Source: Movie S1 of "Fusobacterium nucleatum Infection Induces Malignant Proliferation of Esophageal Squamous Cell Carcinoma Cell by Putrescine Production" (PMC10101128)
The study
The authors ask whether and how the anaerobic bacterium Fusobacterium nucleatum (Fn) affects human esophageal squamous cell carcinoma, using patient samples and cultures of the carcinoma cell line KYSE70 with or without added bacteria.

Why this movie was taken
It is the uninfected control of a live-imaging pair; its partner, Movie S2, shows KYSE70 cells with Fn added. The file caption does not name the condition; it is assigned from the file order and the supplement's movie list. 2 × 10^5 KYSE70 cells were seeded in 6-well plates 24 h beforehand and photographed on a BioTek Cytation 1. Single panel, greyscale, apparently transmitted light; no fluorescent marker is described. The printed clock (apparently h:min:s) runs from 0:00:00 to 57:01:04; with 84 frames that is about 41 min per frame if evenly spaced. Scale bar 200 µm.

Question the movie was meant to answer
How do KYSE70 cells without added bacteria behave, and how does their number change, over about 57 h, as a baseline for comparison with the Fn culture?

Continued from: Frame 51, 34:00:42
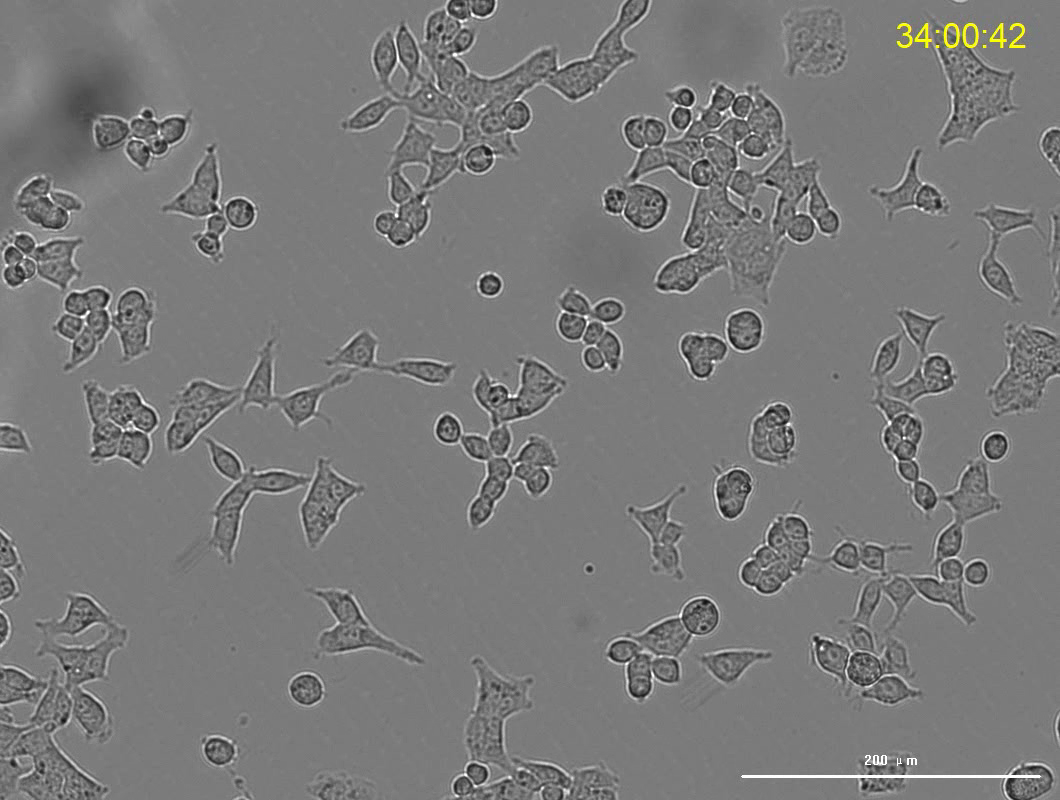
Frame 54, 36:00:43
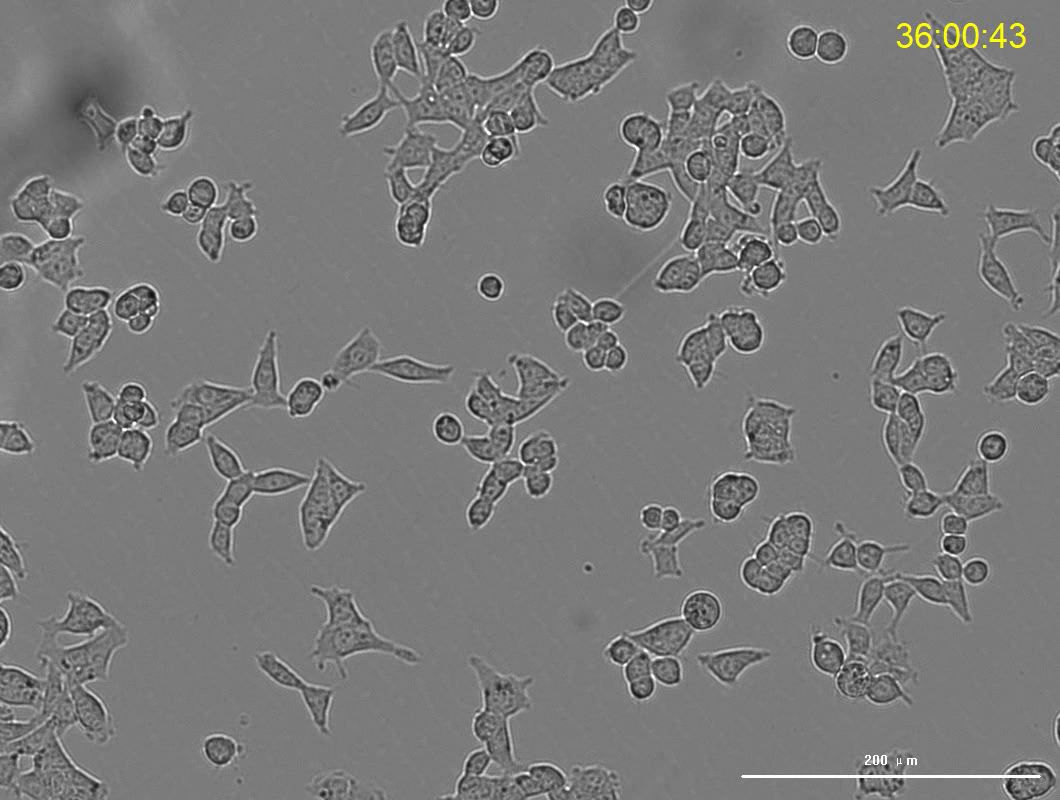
The uninfected population keeps dividing, and the clearest case shows how quickly these cells regain adhesion. An isolated sphere splits by 34.5 h, and its daughters are joined, tapered spindles by 35.5 h. Two round cells in the branching chain also become pairs by 34.5 h, and spread cells elsewhere round by 35.5 h and split by 36 h.

Rounding can mislead about cell number. One thin patch shows a sphere beside a still-ruffled margin at 35.5 h, then two spheres at 36 h; it was probably two apposed cells entering mitosis in turn. The large thin area below the dense cluster becomes two vigorously blebbing masses by 35.5 h, which are smoother by 36 h, favouring division over apoptosis.

Another large sphere cleaves by 34.5 h, shows about three bodies at 35.5 h, then looks like one lobed body. Failed, perhaps multipolar, cytokinesis is likely, though tight contact could hide boundaries. The presumed arrested sphere and the small inert cell remain unchanged.

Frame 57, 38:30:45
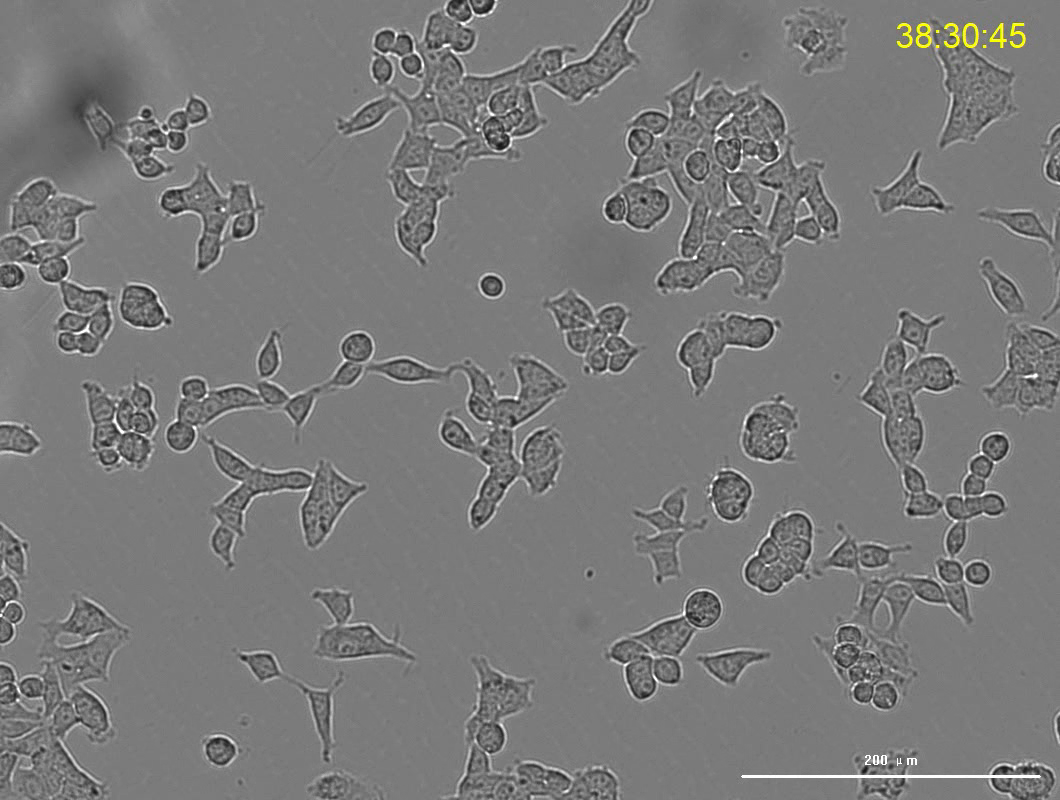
The uninfected cells are still dividing along their chains, and one shows how shape guides the division axis. A spindle in the central chain becomes a sphere by 37 h with a dark bar across it, probably chromosomes aligned at metaphase. By 37.5 h two daughters lie at right angles to that bar, along the mother's former long axis, and by 38.5 h both are tapered. In other adherent cells, retraction fibres and cortical cues preserve this axis (PMC4910015). Its neighbour has already split by 37 h, and a third cell rounds by 38.5 h.

The two spheres from the thin patch were indeed two cells entering mitosis in turn. They change shape together at 37 h, one has clearly split by 37.5 h, and by 38.5 h the patch looks like several flattened cells around one still-round daughter. Their own birth was the division seen in this patch at 18 h, so the cycle took about 19 h in both sisters.

Separation remains unreliable elsewhere. A lobed cluster left of the branching chain becomes one large granular body by 37 h, suggesting fused or unseparated daughters, though compaction could hide boundaries. The thin cells at the lower right give a cluster of small round bodies. The undivided sphere and inert cell are unchanged.

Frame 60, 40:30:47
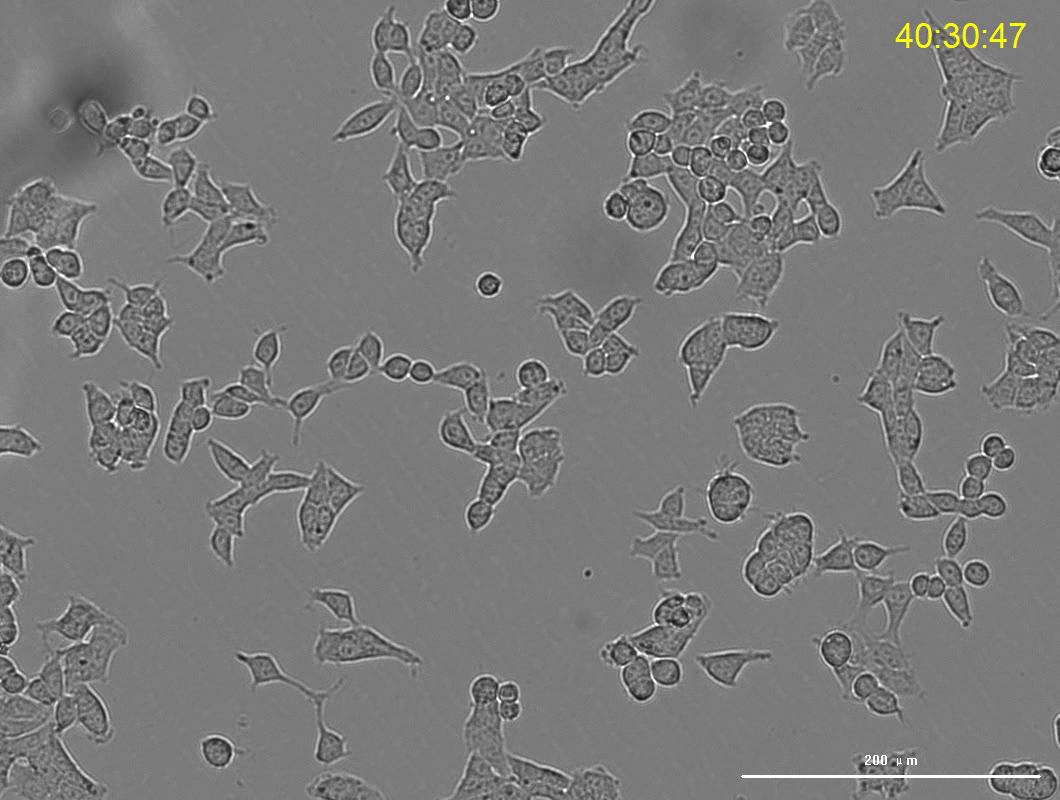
The uninfected cells keep dividing along their chains, while the long-rounded sphere finally breaks down. The round cell left in the central chain splits by 39 h and its daughters spread by 39.5 h. The neighbouring spindle draws in its processes from 39 h and by 40.5 h is two round daughters lined up along its former long axis, again fitting shape-guided spindle orientation. More small round cells crowd the upper part of the dense cluster, suggesting a burst of divisions there.

The large sphere on its spread neighbour is the cell that rounded by 28.5 h, round and whole in every frame until 39 h, about 10.5 h. It turns small, dark and blebbed by 39.5 h and is a lobed cluster at 40.5 h. A severely prolonged mitosis ending in a multipolar division or in apoptosis would fit, but rounding is not proof of mitosis: a small cell in the right-hand chain stayed round from about 27.5 to 39.5 h and still split by 40.5 h.

The granular body near the branching chain opens into several bordered, spreading cells, so my fused-daughters reading was probably wrong: tight cohesion had hidden their boundaries. The lobed body above the blebbing sphere instead flattens into one broad, ruffled patch, whose cell number remains uncertain. The small inert cell blebs from 39 to 40.5 h without spreading.

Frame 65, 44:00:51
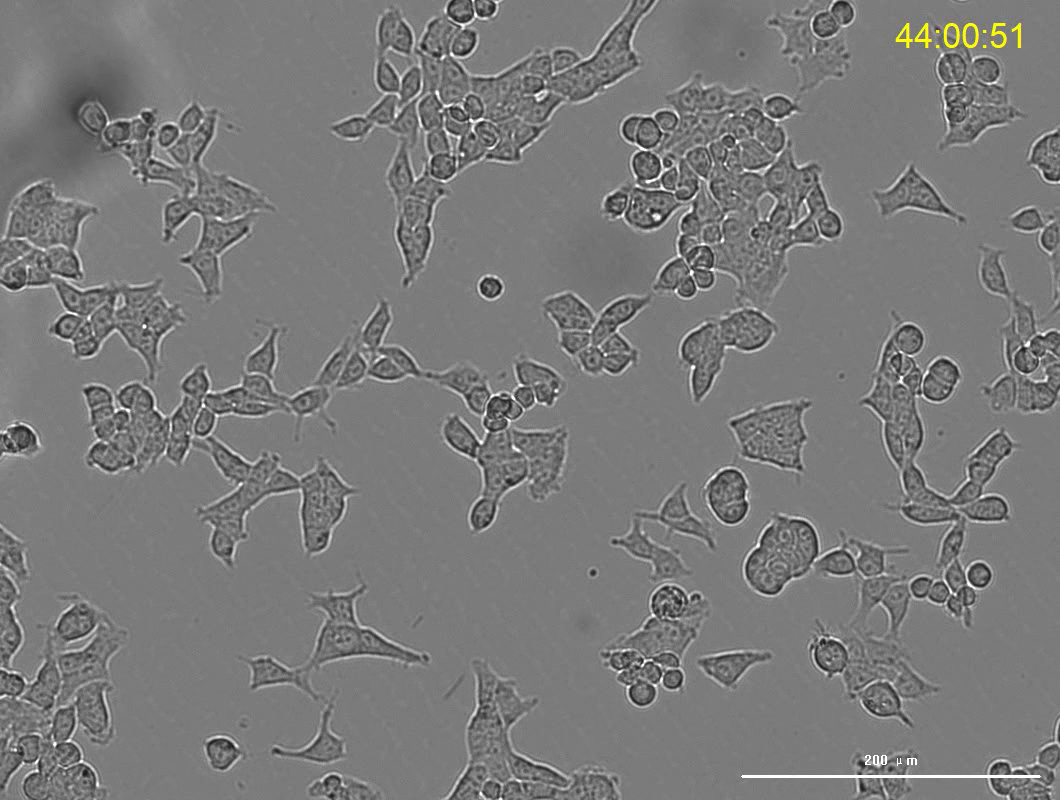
The uninfected KYSE70 cells are still proliferating, and the best-resolved division shows the whole rounding-to-respreading cycle taking about two hours. A spindle projecting from the upper chain is still tapered at 41 h, is two round daughters by 42 h and is tapering again by 43 h. The round pair in the central chain respreads by 42 h, quickly restoring adhesion and chain continuity. Small round cells at the top of the dense cluster flatten into it while others round at its lower edge, so division continues there too. The broad patch at the upper right yields several round cells after 43 h.

A dark sphere above the central chain's right end is replaced by about four small bodies by 44 h, suggesting multipolar division, near-simultaneous neighbouring divisions or fragmentation. The separate blebbing sphere becomes two-lobed by 42 h and stays compact, favouring division with poor separation over apoptosis. The lobed cluster on its spread neighbour now looks like one coarse granular sphere; failed cytokinesis or dying remain possible. The small inert cell is smooth from 41 h and knobbly again at 44 h.

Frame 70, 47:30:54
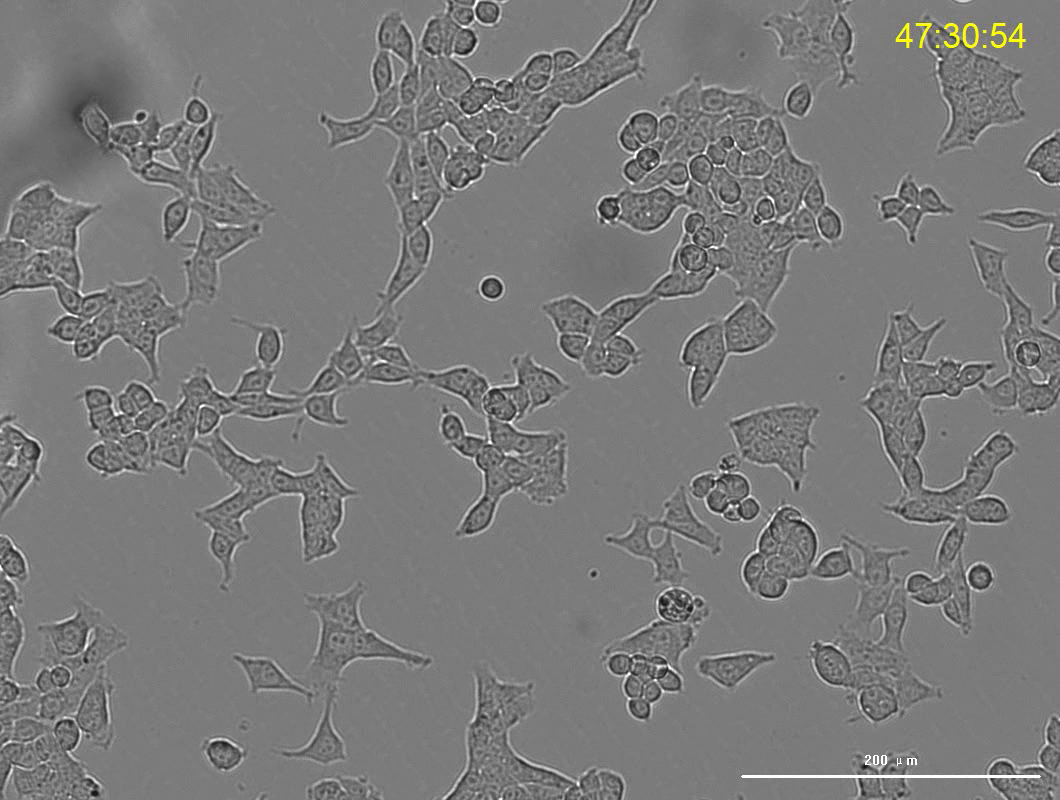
Uninfected KYSE70 colonies are now joining as well as growing. The upper chain's lower tip lengthens toward the central chain and meets it by 46 h, and cells below the dense cluster form a continuous strand with the nearby small island by 46.5 h. Crawling on integrin adhesions, followed by cadherin contact, probably builds these bridges, though division adds length too.

Division remains frequent. The isolated flat triangular patch is two sisters that were born at 17 h and never separated. By 45.5 h one has already split into two small cells beside its rounded sister; the sister follows by 46.5 h, and four small tapered cells remain at 47.5 h. Their cycle took about 28.5 h, much longer than the 17-20 h seen elsewhere, yet they divided within about an hour of each other. The pear-shaped cell in the central group splits by 45.5 h, and the round cells at the upper right have flattened into a sheet by then.

The compact two-lobed body breaks into about six small spheres, one blebbed, suggesting clustered or multipolar divisions, perhaps with fragmentation. A blebbing cell in the upper chain recompacts into one lobed body, again fitting failed separation. The coarse granular sphere has grown more vacuole-like without respreading, so it is probably degenerating. The small inert cell is unchanged.

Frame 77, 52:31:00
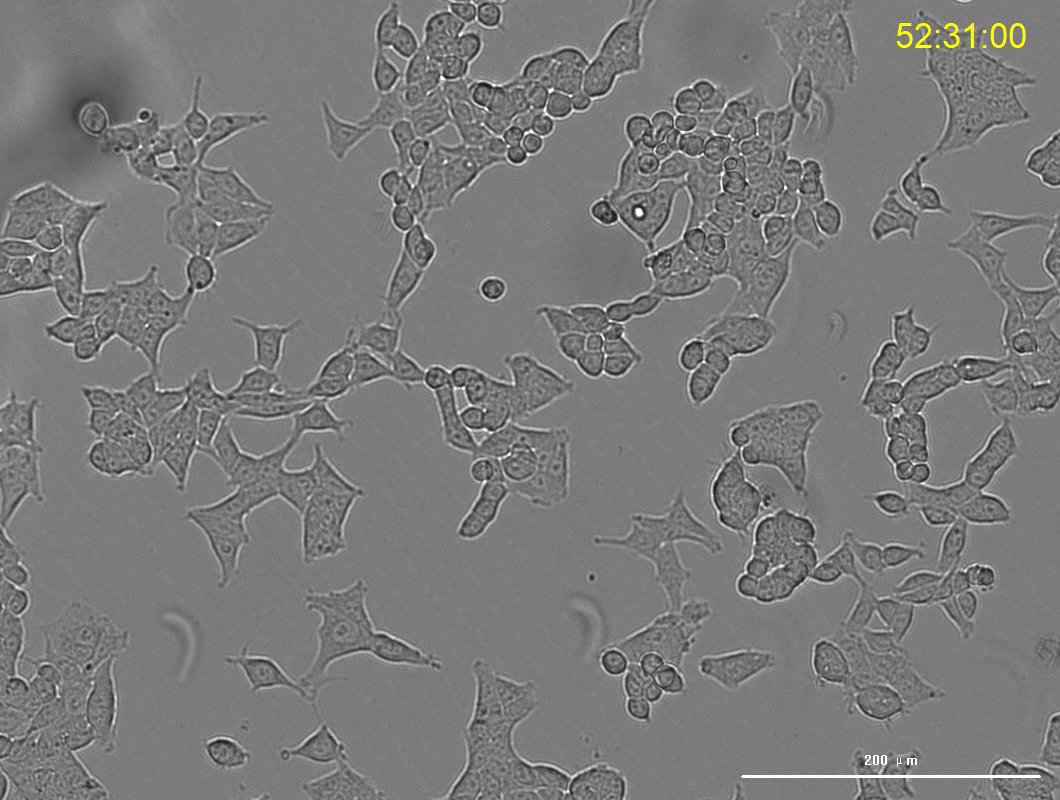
The uninfected KYSE70 population is still proliferating, and division now lengthens the bridges between colonies. A spindle joining the dense cluster to the small island rounds by 51 h, and by 52.5 h two daughters lie in line along the strand. Mitosis thus adds cells there without lasting loss of contact. Small round cells also crowd the upper chain's right arm, and the lower part of the pair beneath the dense cluster becomes about four bodies by 51.5 h, consistent with neighbouring divisions.

The six-sphere cluster compacts by 48 h and later flattens beside the ruffled sheet, so cohesive division fits better than general fragmentation. The four tapered daughters separate into two pairs, one now reaching the sheet above.

The coarse granular sphere loses contrast by 49 h and is gone by 49.5 h, leaving only a ragged remnant on its neighbour; this cell probably died and broke up or detached. Loose cell-sized bodies also drift past at 49 and 51.5 h, so some cells do come off the dish. A teardrop-shaped cell beside the dense cluster enlarges its bright inclusion again after it had shrunk to a dot at 47.5 h, which suits a cycling vacuole better than engulfed material. The small inert cell bulges slightly at 49.5 and 51 h.

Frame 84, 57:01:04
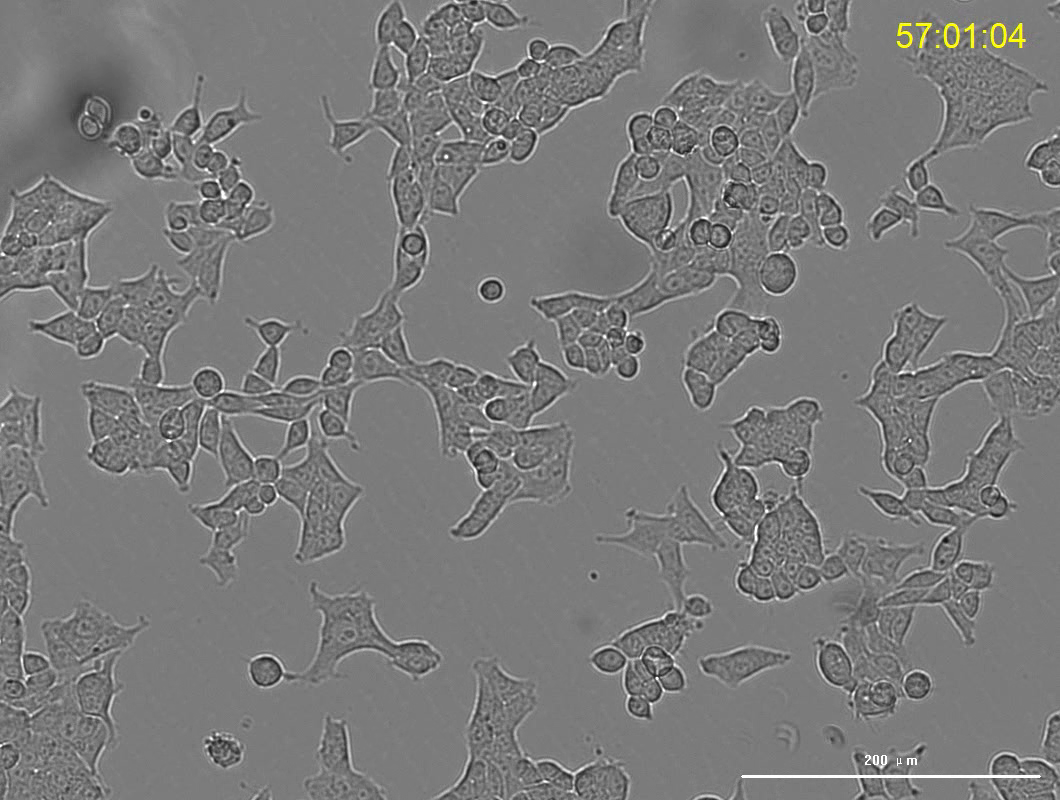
The uninfected KYSE70 population is still proliferating at the end of the recording, with no sign of a general arrest. The isolated triangular cell above the left network is a sphere by 55 h, two daughters by 56 h and tapered again by 57 h, the lower one rejoining the chain. Flat cells in the upper-left colony yield a cluster of round bodies, and the strand's new daughters flatten, thickening the bridge to the small island.

Respreading is not always quick: a round pair inside the dense cluster persists from 53 to 57 h, perhaps because crowding limits adhesion. The teardrop cell's inclusion shrinks at 54.5 h and is gone by 55 h as the cell stays spread, favouring a transient vacuole. The small dark sphere that had clung to its tip since 34 h is last seen at 53.5 h; it never spread and has probably detached or been cleared, a likely loss of one daughter.

Several cells end unresolved, including a spindle newly rounded on a retraction fibre and an isolated cell suddenly covered in blebs, either dividing or dying. The small inert cell never spread or divided. Open substrate remains, so space probably does not yet limit overall growth, making this a clearly growing baseline.

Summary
KYSE70 cells grow as adherent, cohesive carcinoma colonies. A cell grips the dish, rounds for mitosis, cleaves, often with blebbing, and usually respreads beside its neighbours. At 0 h about a hundred mostly compact cells lay as singles, pairs and short chains. Divisions ran throughout, and the best-resolved rounding-to-respreading sequence took about two hours (41-43 h). Cells traced from birth near 0.5-1.5 h mostly divided again at 18-20 h, and many of their daughters at about 35.5-40.5 h, a cycle of roughly 16-21 h; other traced pairs took 22-29 h. By 19.5 h pairs had become small clusters, and by 34 h branched chains and dense islands. From 46 h colonies joined by extension and contact, with division adding cells to the bridges, so a network filled much of the field by 57 h. Integrin adhesion and cadherin cohesion probably underlie this behaviour, but neither was labelled. Most blebbing cells that could be followed recovered. A few did not: one long-rounded cell became a granular sphere and vanished at 49.5 h, a small dark daughter was lost after 53.5 h, and occasional loose cells drifted past.

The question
The movie answers this clearly in direction and partly in number. Without added bacteria, KYSE70 cells attach, divide asynchronously, crawl modestly and merge into colonies. Hand counts give about 100 cells at 0 h and roughly 390 at 57 h, close to fourfold, and the cell-covered share of the field rises steadily from about 14% to 51%. That is an average doubling of about 30 h, slower than the 16-21 h cycles of the clearest lineages, so part of the population must cycle slowly, rest or be lost. Covered area doubled in about 23 h early (0-18.5 h) and about 44 h late (38.5-57 h), although early spreading inflates the first figure. Cells still divide at 55-57 h and open substrate remains, so general arrest is not evident. The final count is approximate: crowded borders are hard to see, cells cross the field's edges, and death is unmarked. The supplement lists this as the culture without Fn. It is one field, and it cannot show Fn's effect without Movie S2 and replicates.

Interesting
1. Sisters divide together. Of seven pairs followed from birth, six divided again within about 2.5 h of each other, although cycle length ranged from about 17 to 29 h between pairs; in the seventh, one sister divided at 19.5 h and the other not before about 53 h. Inherited cycle length is likely: in tracked leukaemia cells, sister cycles are strongly correlated (PMC6303304). Sisters often stay in contact, so local signals could contribute. Confidence is moderate to high for the timing and moderate for the cause. A FUCCI reporter, comparing sisters with unrelated neighbours in contact, would test it.

2. Some large cells round for many hours or become multilobed. One stayed round from 28.5 to 39 h and then broke down; another divided into several lobes at 19.5 h, appeared to hold a round inner body for hours, and had a small dark sphere outside it by 34 h. Mitotic delay, multipolar spindles, failed cytokinesis or cell-in-cell capture could explain these. Confidence is low to moderate, since several apparent fusions proved to be tight clumps, and a small cell that stayed round for about 12 h still divided. H2B and tubulin reporters with a membrane label, plus centrosome staining, would decide.

3. Several spindle cells divide along their former long axis, including within chains and a bridge (36-40.5 h, 51-52.5 h). Adhesion memory may orient mitosis and lengthen colonies, as retraction fibres and Gαi1-LGN-NuMA do in other cells (PMC4910015). Confidence is moderate from few examples. Measuring division angles on micropatterns, with and without LGN or cadherin disruption, would test it.

